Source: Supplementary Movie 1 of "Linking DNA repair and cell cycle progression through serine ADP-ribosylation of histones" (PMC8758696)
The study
The authors work with the amoeba Dictyostelium discoideum. They compare the parental strain Ax2, a strain lacking the histone H3 variant H3b (h3b−), and h3b− cells expressing Flag-tagged wild-type H3b or a form mutated at serines 10 and 28 (S10T S28A), with or without the DNA-breaking drug phleomycin.

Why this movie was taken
It belongs to the live imaging of dividing cells. Cells express GFP-H2B (green), a histone that marks chromatin. Two panels are shown side by side, labelled by the authors "Normal" (left) and "Anaphase Bridge" (right); the strain and treatment in each panel are not stated. In these experiments treated cells received 100 µg/ml phleomycin for 1 h, and imaging ran between 2 and 6 h after treatment, under agar, by confocal microscopy (60x). Images are 2D projections of 3D stacks, taken every 30 s. No clock is printed. Scale bar 10 µm.

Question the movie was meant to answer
How does the GFP-labelled chromatin behave as cells divide, and does it differ between the two panels?

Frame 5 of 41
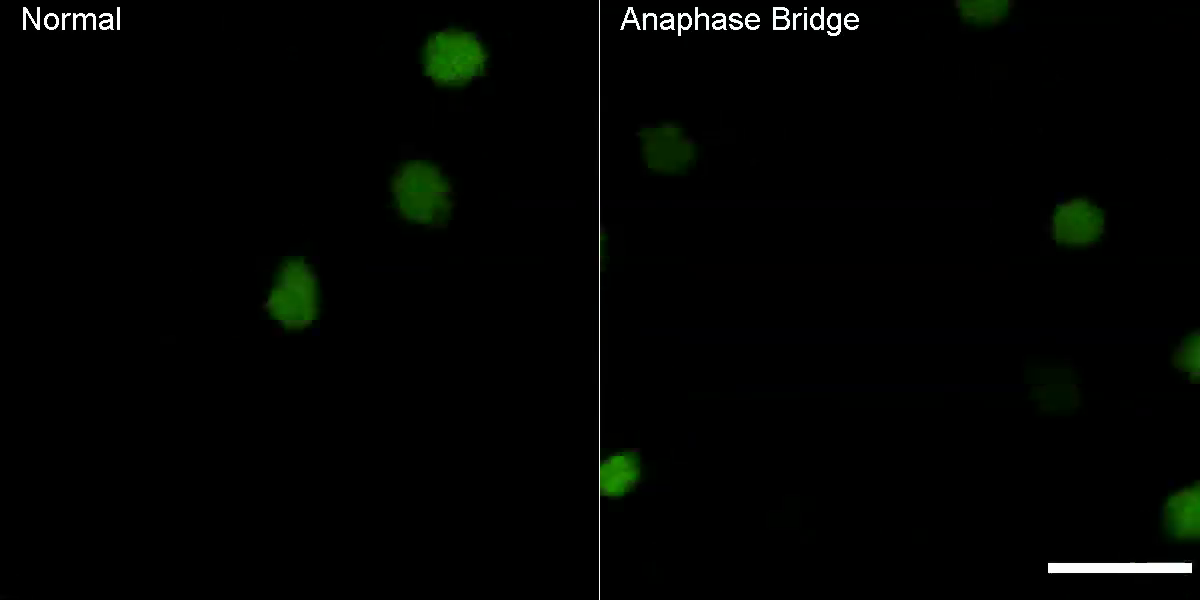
These are nuclei of *Dictyostelium* amoebae, each packing a small haploid genome (six chromosomes in standard laboratory strains) around histones that include the GFP-H2B reporter, so the signal maps chromatin while the cell bodies stay unseen. In other work on this organism, growing cells spend most of their cycle in G2 with almost no G1, then pass through mitosis in minutes. Chromosomes condense and a spindle forms inside a largely intact nuclear envelope, pulling sister chromatids apart. Phleomycin breaks DNA. Broken ends that are misjoined, or sisters left entangled, can tether the separating sets as an anaphase bridge. The movie can show whether separation is clean, but because strain and treatment are unstated, it cannot by itself assign a cause.

At present the nuclei look to be in interphase, probably G2 in most. Chromatin fills broad, roughly 4 µm bodies fairly evenly, with no condensed plate, paired masses or connecting strand in either panel. One "Normal" nucleus is elongated, probably deformed as its cell moves. A nucleus at the edge of the "Anaphase Bridge" panel is smaller and brighter, which could mean early condensation, though it is partly cropped. Brightness differs between nuclei, most likely reflecting uneven GFP-H2B expression.

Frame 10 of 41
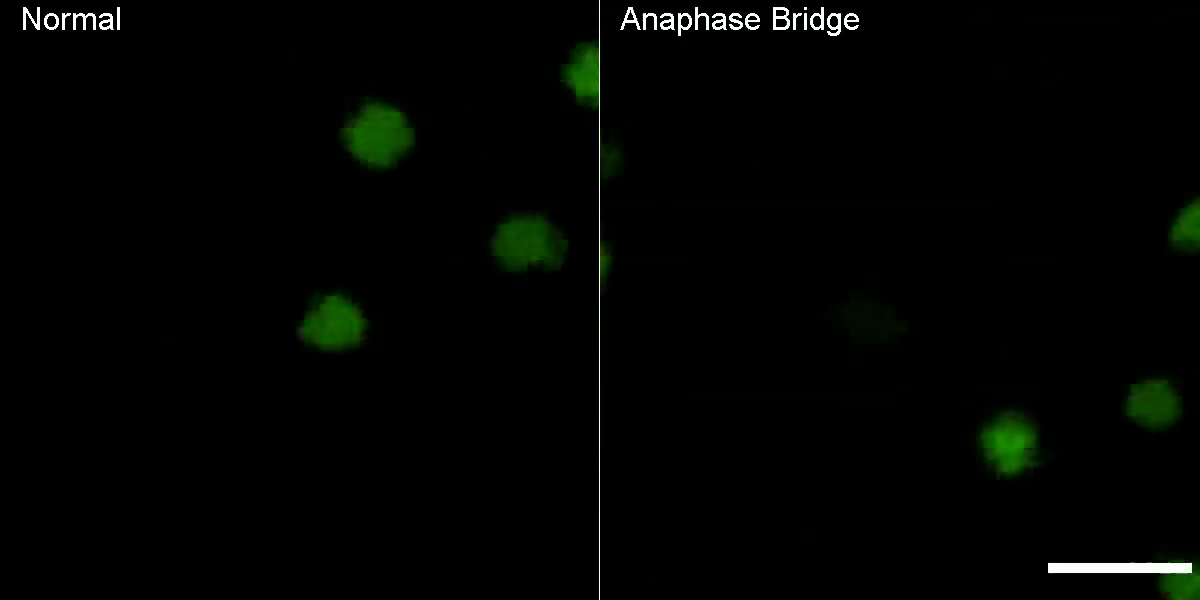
The amoebae are crawling and none divides in this 2.5 min interval. Their nuclei ride along as passive cargo, with several in both panels shifting roughly 8-14 µm (about 3-5 µm/min), within the usual range for Dictyostelium motility. Cells also enter and leave the field, so its nuclei are not a fixed population. The elongated "Normal" nucleus has rounded up without splitting, supporting transient deformation by cytoskeletal forces or by squeezing under the agar. Its neighbour keeps a dimmer lobe at its margin, possibly a chromatin-poor nucleolus, which in this species sits against the nuclear envelope.

In the "Anaphase Bridge" panel, the small bright nucleus suspected of condensing left view, so that idea remains untested. A different nucleus has moved in from the opposite edge, and its GFP-H2B now looks concentrated toward the centre with a ragged margin. This could be early chromosome condensation, but a change in nuclear orientation within the projection could look similar. No separating sisters or bridge are visible yet.

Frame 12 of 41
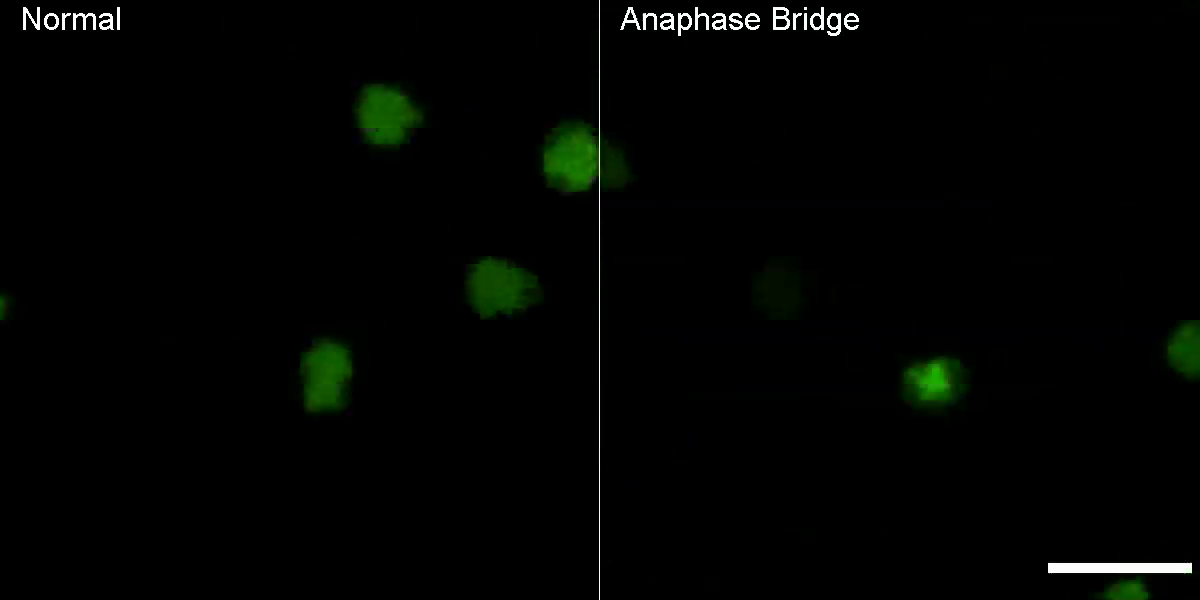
The off-centre nucleus in the "Anaphase Bridge" panel is probably entering mitosis. Its chromatin draws together over two successive frames into a bright, irregular core about 3 µm across, inside a dimmer rim that still spans roughly 4 µm. This progression favours condensation, probably prophase to prometaphase, over a chance change in orientation. Condensins presumably compact the chromosomes while a spindle assembles. The rim may be GFP-H2B in less compact chromatin or unincorporated histone held in by the largely intact envelope, though out-of-focus light could contribute. The cell still travels, about 4.5 µm in the first 30 s and 2.5 µm in the next. Dictyostelium usually rounds up and stops crawling at division, but a single slower step cannot establish that here.

The "Normal" nuclei remain broad and fairly even. One lengthens again without condensing, which fits mechanical deformation, and the nucleus entering from the edge has a dim peripheral notch, possibly a nucleolus. No sister sets or bridge have appeared.

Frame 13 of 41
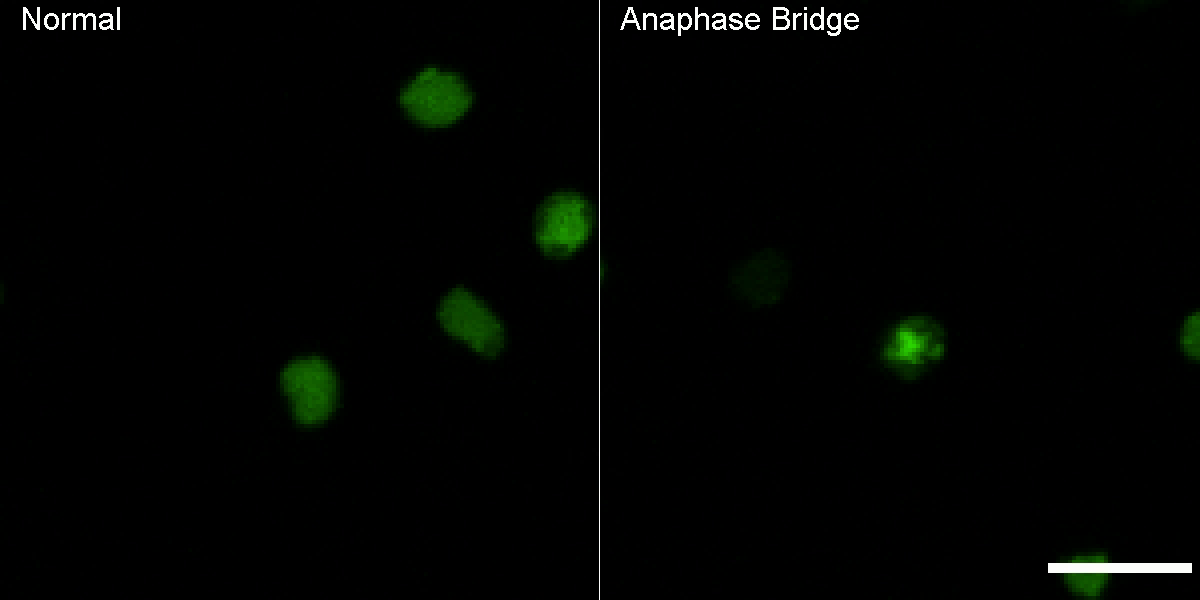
The condensing nucleus in the "Anaphase Bridge" panel is probably still in prophase or prometaphase. Its bright GFP-H2B core has become more branched, with clumps reaching toward the dimmer rim and darker gaps between them. Chromosomes packing into separate thick bodies would look like this, though sharper image detail in this frame may exaggerate the change. The chromatin has formed neither a plate nor two sets, so any bridge would come later. The nucleus still moves about 2.8 µm in 30 s, similar to the last step, so its cell has not clearly stopped crawling.

Among the "Normal" nuclei, one elongated nucleus rounds up while its neighbour lengthens, without condensing or splitting, which again fits reversible squeezing during migration. The nucleus near the divider keeps its dim peripheral pocket as it travels about 4.7 µm, strengthening the nucleolus reading. Its brighter interior and dimmer rim might also be early condensation, but one frame cannot settle that.

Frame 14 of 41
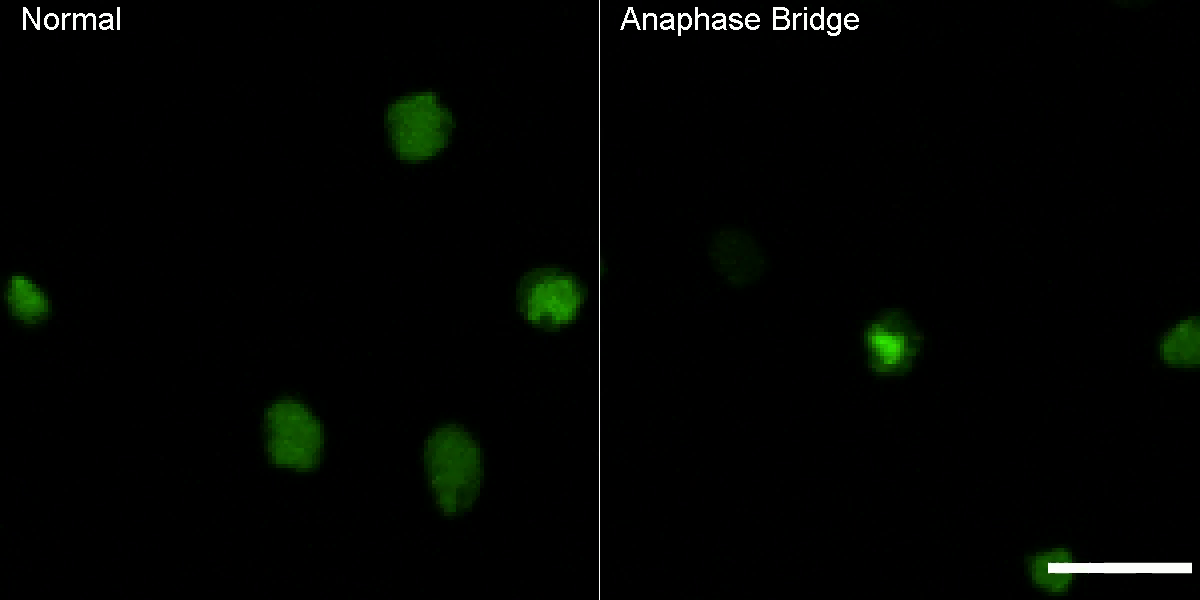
The chromosomes in the dividing "Anaphase Bridge" nucleus are probably gathering toward a metaphase arrangement. The branched GFP-H2B clumps have drawn into one compact, slightly elongated bright mass, still off-centre within the dim nuclear rim. Spindle microtubules capturing and pulling on kinetochores could cluster them this way, though a change in viewing angle might also hide the gaps. The nucleus moves only about 1.7 µm, its smallest step so far, consistent with its cell slowing for division.

The "Normal" nucleus near the divider now more strongly suggests early condensation: its brighter, grainier chromatin has pulled away from a wider dim rim on one side. The persistent dark notch is probably still the nucleolus, indicating an earlier stage than in the other panel. This nucleus travels about 5 µm, so its cell remains motile. Its interphase-like neighbours stay even in texture; one appears displaced about 10 µm, unusually fast if it is the same nucleus. Neither panel shows sister separation yet.

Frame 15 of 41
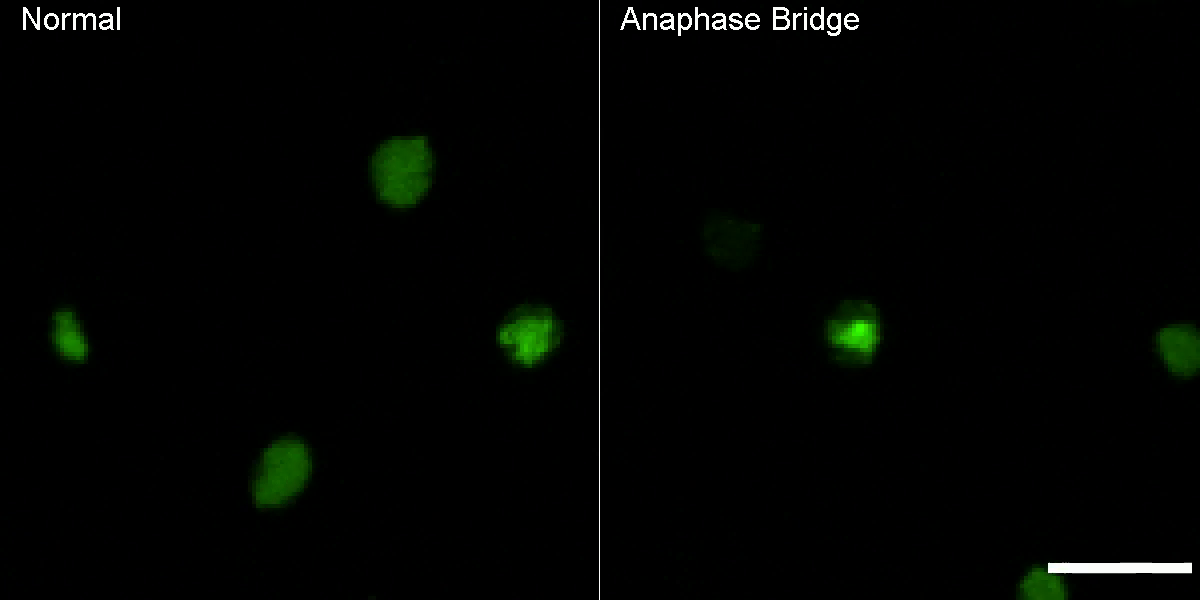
The "Normal" nucleus near the divider is now very probably in prophase or prometaphase. Its GFP-H2B chromatin has drawn into thick, branched clumps with a widening dim rim around them, as in the other panel two frames ago, so condensation has continued over successive frames. The dark notch is now a gap between chromosome arms or clumps; whether the nucleolus still occupies it is unclear. All four "Normal" nuclei still visible shift about 3-4 µm with a shared component, suggesting some field drift, so this cell's own speed is uncertain. A fifth, interphase-like nucleus has gone from view without any sign of dividing.

In the "Anaphase Bridge" nucleus, the chromosomes stay clustered in a compact bright mass with a short side extension, probably still being aligned by the spindle. It moves about 2.8 µm, which weakens my earlier suggestion that its cell was slowing. Neither nucleus shows separating sisters, so no bridge can yet be judged.

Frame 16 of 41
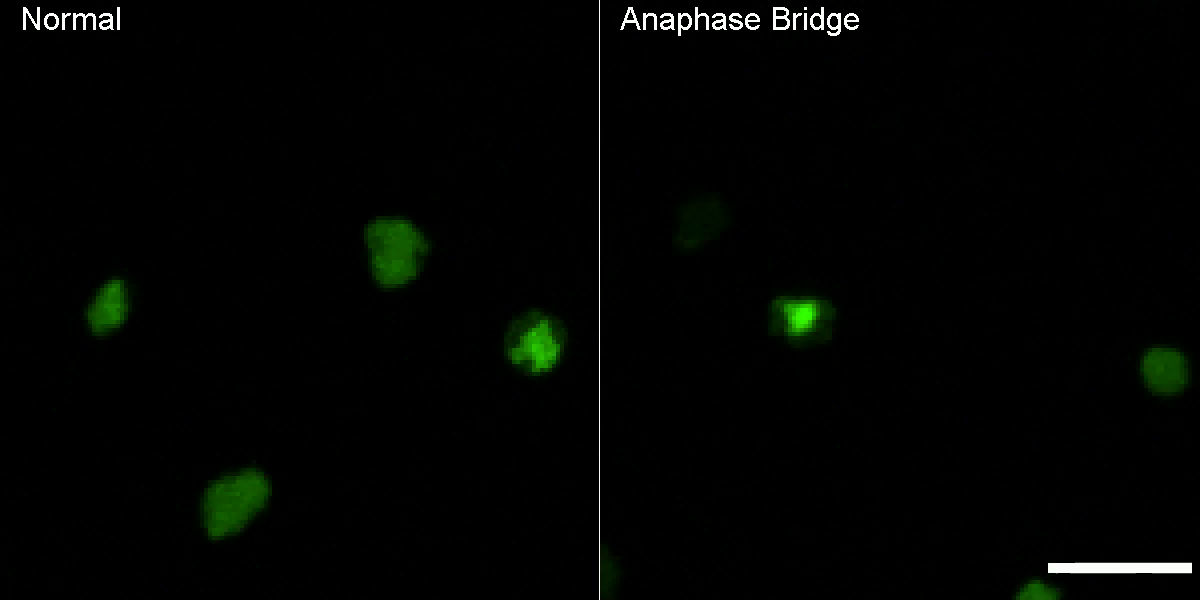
The "Anaphase Bridge" nucleus is probably nearing or at metaphase. Its chromosomes have tightened into one bright GFP-H2B mass about 2-2.5 µm across, losing the side extension and sitting more centrally within a dim rim that still spans about 4 µm. Spindle forces gathering the chromosomes would explain this, although no clear plate is resolved and the spindle is unlabelled. The rim indicates a nuclear compartment still surrounding the chromosomes. In other work on Dictyostelium the envelope persists through mitosis but lets proteins diffuse freely after prophase (PMC8834467), so the rim is more likely less compact chromatin than free histone sealed inside.

The mitotic "Normal" nucleus follows a step behind. Its thick clumps have drawn further inward into a lobed mass, widening the dim rim, which suggests late prophase or prometaphase. It moves only about 0.7 µm while its interphase-like neighbours move 3-6 µm in different directions, so its cell may be slowing for division. The "Anaphase Bridge" nucleus still travels nearly 4 µm, so slowing is not shared by both. Sisters remain unseparated in each.

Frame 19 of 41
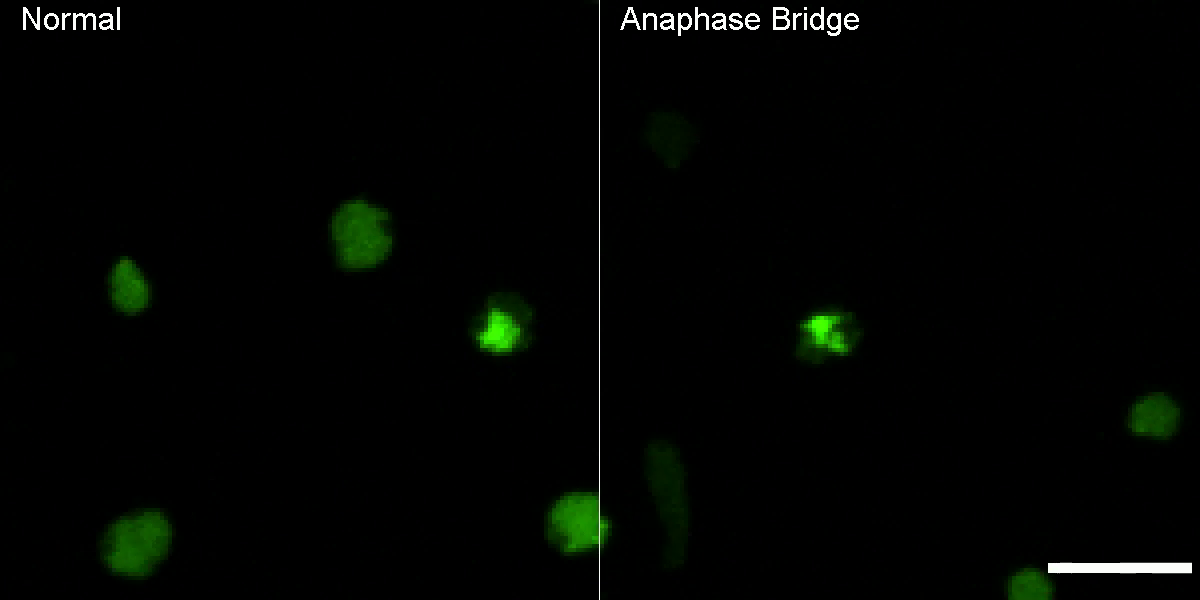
The chromosomes in the "Normal" cell have probably reached late prometaphase or metaphase. Over 90 s, their GFP-H2B mass tightens from lobed clumps into a brighter, compact body about 2.5-3 µm across, pressed to one side of the dim nuclear rim. No plate is resolved, so the stage stays tentative.

The "Anaphase Bridge" chromosomes first remain compact, then extend into a band, and now form a forked mass with arms and dark gaps. That weakens my earlier near-metaphase reading. They may still be congressing, or a tilting spindle may expose a different face. Early separation is possible, but the arms are joined and no two sets pull apart, so this is not yet a bridge.

This nucleus now moves only about 2 µm in 90 s, consistent with its cell slowing for division, whereas the "Normal" one resumes steps of 2-3 µm. A dim nucleus entering beside the divider stretches to about 8 µm without condensing, probably through squeezing.

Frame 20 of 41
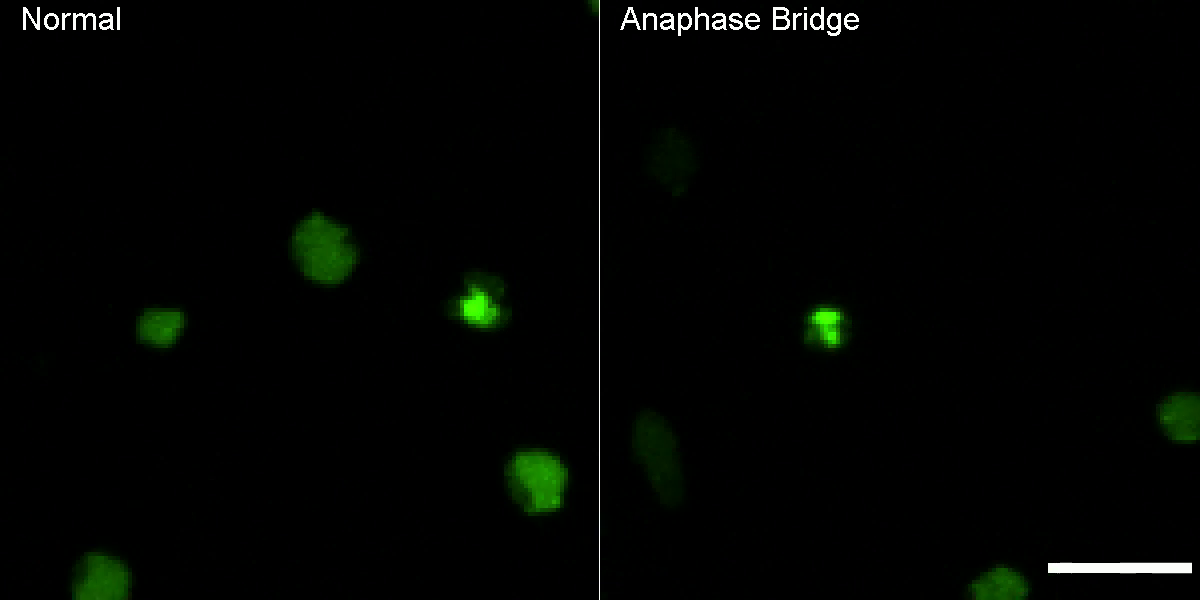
The chromosomes in the "Anaphase Bridge" cell may be starting to separate. The forked GFP-H2B mass has reorganised within 30 s into two bright lobes joined by a narrower neck, with centres only about 1.2 µm apart. Early anaphase would look like this, but so would a twisted or obliquely viewed metaphase array. The neck is therefore not yet a bridge: normal sisters also touch at anaphase onset, so only a link that persists as the lobes move apart would count. In the same 30 s the whole nuclear compartment contracts from about 4.2 to 3.5 µm across as much of the dim rim disappears. Looser chromatin being drawn into the mass, or unbound histone leaking from the permeable nucleus, could cause this. The nucleus moves about 0.5 µm while its neighbours move 1-3 µm, supporting a slowed cell.

The "Normal" chromosomes stay in one compact mass, about 2-2.5 µm across, against one side of a still-wide dim rim, consistent with late prometaphase or metaphase. This nucleus still travels about 2 µm. The interphase-like nucleus below it, now fully in view, has a dim peripheral pocket, probably a nucleolus, and no condensation.

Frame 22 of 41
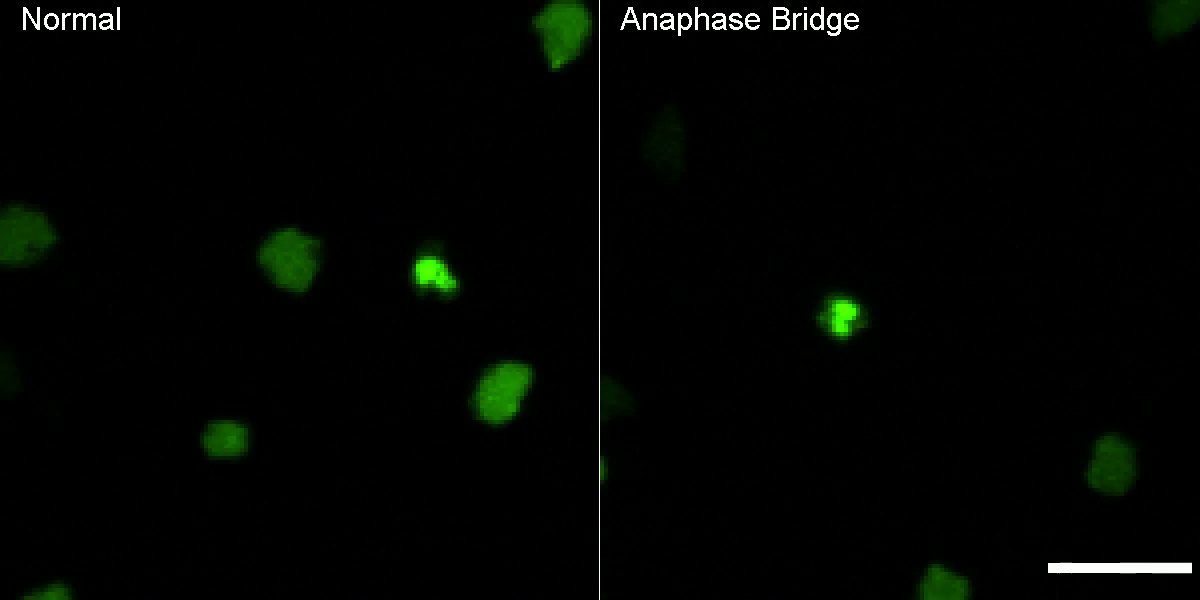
Neither cell has separated its sisters. In the "Anaphase Bridge" cell, the two lobes that hinted at early anaphase merge within 30 s and remain one lobed GFP-H2B mass about 2-2.5 µm across. That argues against my earlier suggestion of separation: the neck was more likely part of a turning or still-congressing chromosome cluster. The nucleus moves only about 1 µm per frame while several neighbours move 3-6 µm, supporting a slowed cell. About 5 min after condensation became evident, its chromosomes probably remain in prometaphase or metaphase.

The "Normal" chromosomes briefly send out a loop-like side group, which then draws back into a short tail on the main mass. An incompletely aligned chromosome being pulled inward would fit, as would spindle tilt. The two parts are unequal and do not move apart, so this is not clear anaphase. This nucleus also loses most of its wide dim rim, shrinking from about 4.1 to 3.7 µm across, as the bridge-panel nucleus did; the contraction is therefore a shared step before anaphase, not a sign of the bridge. The neighbour below loses its visible nucleolar pocket while elongating, probably by rotating, without condensing.

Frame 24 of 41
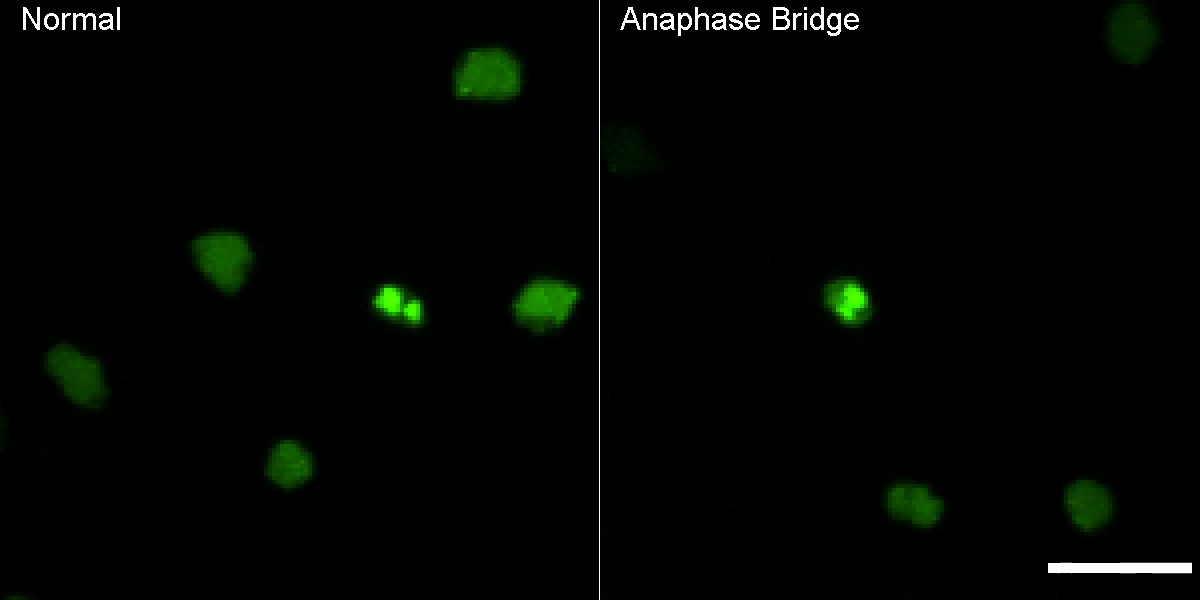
The chromosomes in the "Normal" cell may be entering anaphase. Over two successive frames the short tail on the main mass becomes a distinct second GFP-H2B body, divided from it by a narrow dim gap, with centres about 1.5 and then 1.9 µm apart. Spindle forces drawing sister sets apart would fit. However, the bodies remain unequal, roughly 2 and 1.3 µm across, whereas sister sets should match, so an oblique view or an unaligned chromosome group remains possible. Continued separation would decide it.

The "Anaphase Bridge" chromosomes are still one lobed mass, now off-centre within a dim rim about 3-3.5 µm across. Their lobes shift without moving apart, suggesting continued prometaphase or metaphase about 6 min after condensation became evident. This nucleus moves only about 1.3 µm in 60 s, again supporting a slowed cell.

A nucleus below it becomes two-lobed, but its chromatin stays dim and uncondensed, so squeezing or a nucleolar indentation is likelier than division.

